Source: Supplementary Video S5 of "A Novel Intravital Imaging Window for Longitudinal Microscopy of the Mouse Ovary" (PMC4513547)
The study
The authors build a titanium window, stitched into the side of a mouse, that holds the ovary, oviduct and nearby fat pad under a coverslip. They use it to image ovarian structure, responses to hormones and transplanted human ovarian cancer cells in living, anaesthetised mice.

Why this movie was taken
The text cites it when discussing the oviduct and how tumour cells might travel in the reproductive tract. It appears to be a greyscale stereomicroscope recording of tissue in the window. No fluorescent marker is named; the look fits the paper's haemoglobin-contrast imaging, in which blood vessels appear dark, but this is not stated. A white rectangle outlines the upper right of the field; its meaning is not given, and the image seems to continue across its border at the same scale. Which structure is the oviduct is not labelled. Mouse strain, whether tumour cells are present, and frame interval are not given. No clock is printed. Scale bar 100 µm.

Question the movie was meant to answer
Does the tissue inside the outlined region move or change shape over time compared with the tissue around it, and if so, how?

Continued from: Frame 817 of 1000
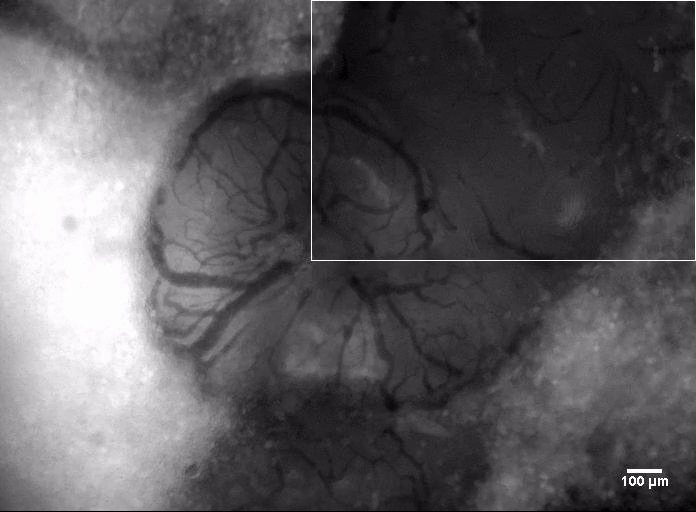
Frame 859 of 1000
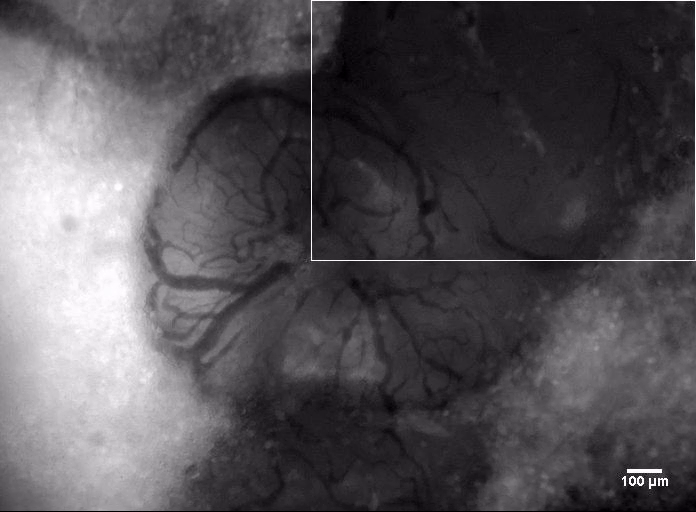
Small luminal bodies shuttle along the coil again while its wall changes slowly. They run quickly in both directions over the arch until about frame 840. Several others slide more than 200 µm from the left lobe toward the outlined part and come to a pause by the end. The main streak stays against the curved vessel, so only part of the contents is moving. Pressure from a neighbouring contraction is a likely driver, because the bodies first reverse and then stop beneath vessels that do not shift.

The lower right wall stays open, its straighter branches opening slightly farther as the rim vessel fades, and the left wall eases outward by only about 5 µm. These segments are therefore holding or slowly relaxing, with no new curl.

In the outlined region, the vessel on the coil side of the swelling can be followed nearly to the coil's marginal vessel, while the V-shaped vessel largely disappears. The swelling itself drifts only about 10 µm, so this surface probably tilts as its tube refills or relaxes. The brightness step of the last note fades gradually.

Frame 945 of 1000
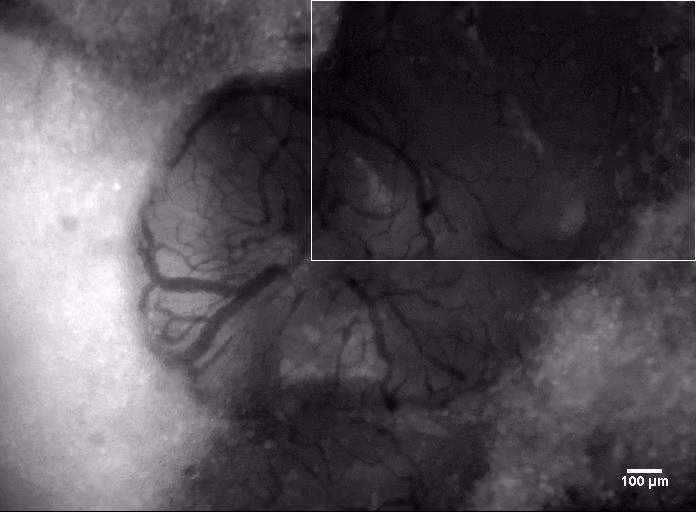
The coil's small luminal bodies turn back and leave while its left wall relaxes. The bodies that had paused at about frame 858 slide more than 200 µm back over the arch toward the left lobe and are gone from the outlined part by about frame 895. The main streak remains near the curved vessel, narrowing slightly. The outer loop and middle tube carry no obvious large bodies. This gentle out-and-back course is again better explained by muscle pressure than by one-way ciliary transport.

The left wall eases outward gradually by about 20 µm, trunk and rim alike, and the side branches spread, while the inner marginal and lower rim junctions barely shift. Only the last few micrometres, near the end, are shared by the whole field, so most of this is local relaxation. The lower right wall stays open until about frame 930 and then just begins to curl.

In the outlined region a fine vessel appears from about a third of the way through and persists, linking the vessel on the coil side of the swelling to one beside the pale streak farther out. The swelling's rounded edge emerges too, as this surface bulges or tilts.

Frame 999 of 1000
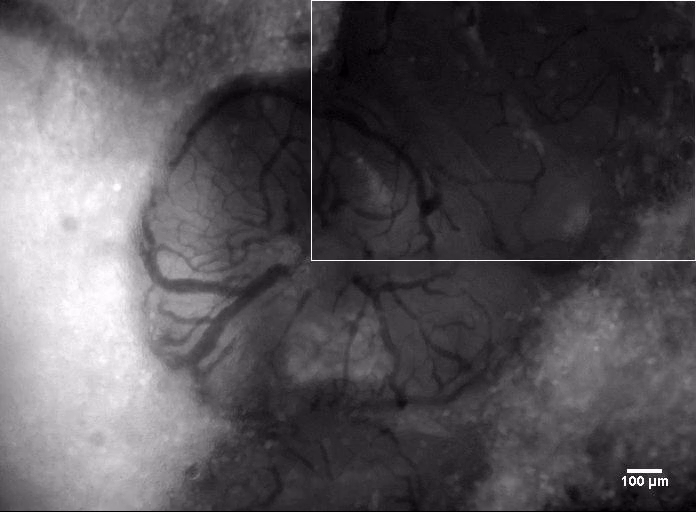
The outer loop carries material rapidly to and fro once more. From about frame 950 pale bodies pass both ways along it; one parks near the loop's far end beside the probable fat from about frame 971 to 987, then shoots more than 300 µm toward the edge of the field within about eight frames. The V-shaped vessel over this loop becomes clear again as the bodies move beneath it.

The lower right wall curls at the same time, probably as smooth muscle there shortens or eases. Its branches re-form an arc and the rim vessel reappears by about mid-interval. The pale lobules shift about 20 µm and the lower rim junction a little over 10 µm away from the left wall, while the inner marginal junction and flanking probable fat barely move. The streak in the coil stays in place, so transport in one segment need not move the next.

Overall, the outlined tissue shows oviduct motility with clear luminal transport that repeatedly stops and reverses. Net delivery in one direction is not established, and nothing identifies the moving bodies as eggs, mucus or tumour cells.

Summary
The structure is very probably an oviduct coil around its vascular mesosalpinx: pale bodies travel along curved, tube-shaped paths beneath surface vessels that stay in place. Three lumens show this: the arch of the coil, a middle tube beside the swelling, and an outer loop. In the middle tube a train of bodies runs about 700 µm toward the swelling from frame 283, turns near 363 and leaves by about 400. Coil contents shuttle in both directions, most rapidly near 519-547. The outer loop empties by 267, refills from about 410, expels a large body near 777 and is active again from 950. The wall moves more slowly, by 15-40 µm. In two rounds the swelling pulls back (near 375 and 705-713), then the coil's inner margin, then its left wall, then the lower right wall (near 525 and 785). Smooth muscle contracting in sequence would explain this, although traction between segments could contribute. One whole-field jolt at 741-747 is separate and too isolated for regular breathing. The measured trunk stays about 43 µm wide, so vasoconstriction is not evident. Rates in seconds cannot be given, because the frame interval is unknown.

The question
Yes. The outlined tissue moves and changes shape more than the flanking probable fat: the swelling shifts by up to about 40 µm, the fat mostly by 10 µm or less. The larger motion is inside it, where contents move hundreds of micrometres, stop and reverse. The rest of the coil also deforms, roughly in sequence with the outlined part. Surface vessels appear and fade as the wall tilts, bulges or changes depth, and steps in overall brightness near 343, 489, 557 and 817 occur without movement. Net transport in one direction is not established, and the bodies are not identified, so tumour-cell movement is not shown.

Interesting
Transport reverses instead of running one way. In mouse oviducts, cumulus-egg masses swing back and forth with contractions, while cilia alone carry them steadily forward [PMC13128679], so muscle is the likelier driver here. Confidence is high for the reversal and moderate for the cause; blocking contraction with nicardipine would test it.

The middle tube's flow turns back just as the swelling retreats (about 360-385), and small bodies leave it again when the swelling retreats near 700-715. The swelling may be a segment that fills and then squeezes. Confidence is moderate, because two events could coincide; imaging the lumen's width by optical coherence tomography would show whether the wall closes.

The order swelling, inner margin, left wall, lower right wall occurs twice, hinting at a contraction passing around the coil. Confidence is moderate, since the jolt at 741-747 overlaps the second round and tethered tissue could pass movement along; calcium reporters in smooth muscle would separate the two.

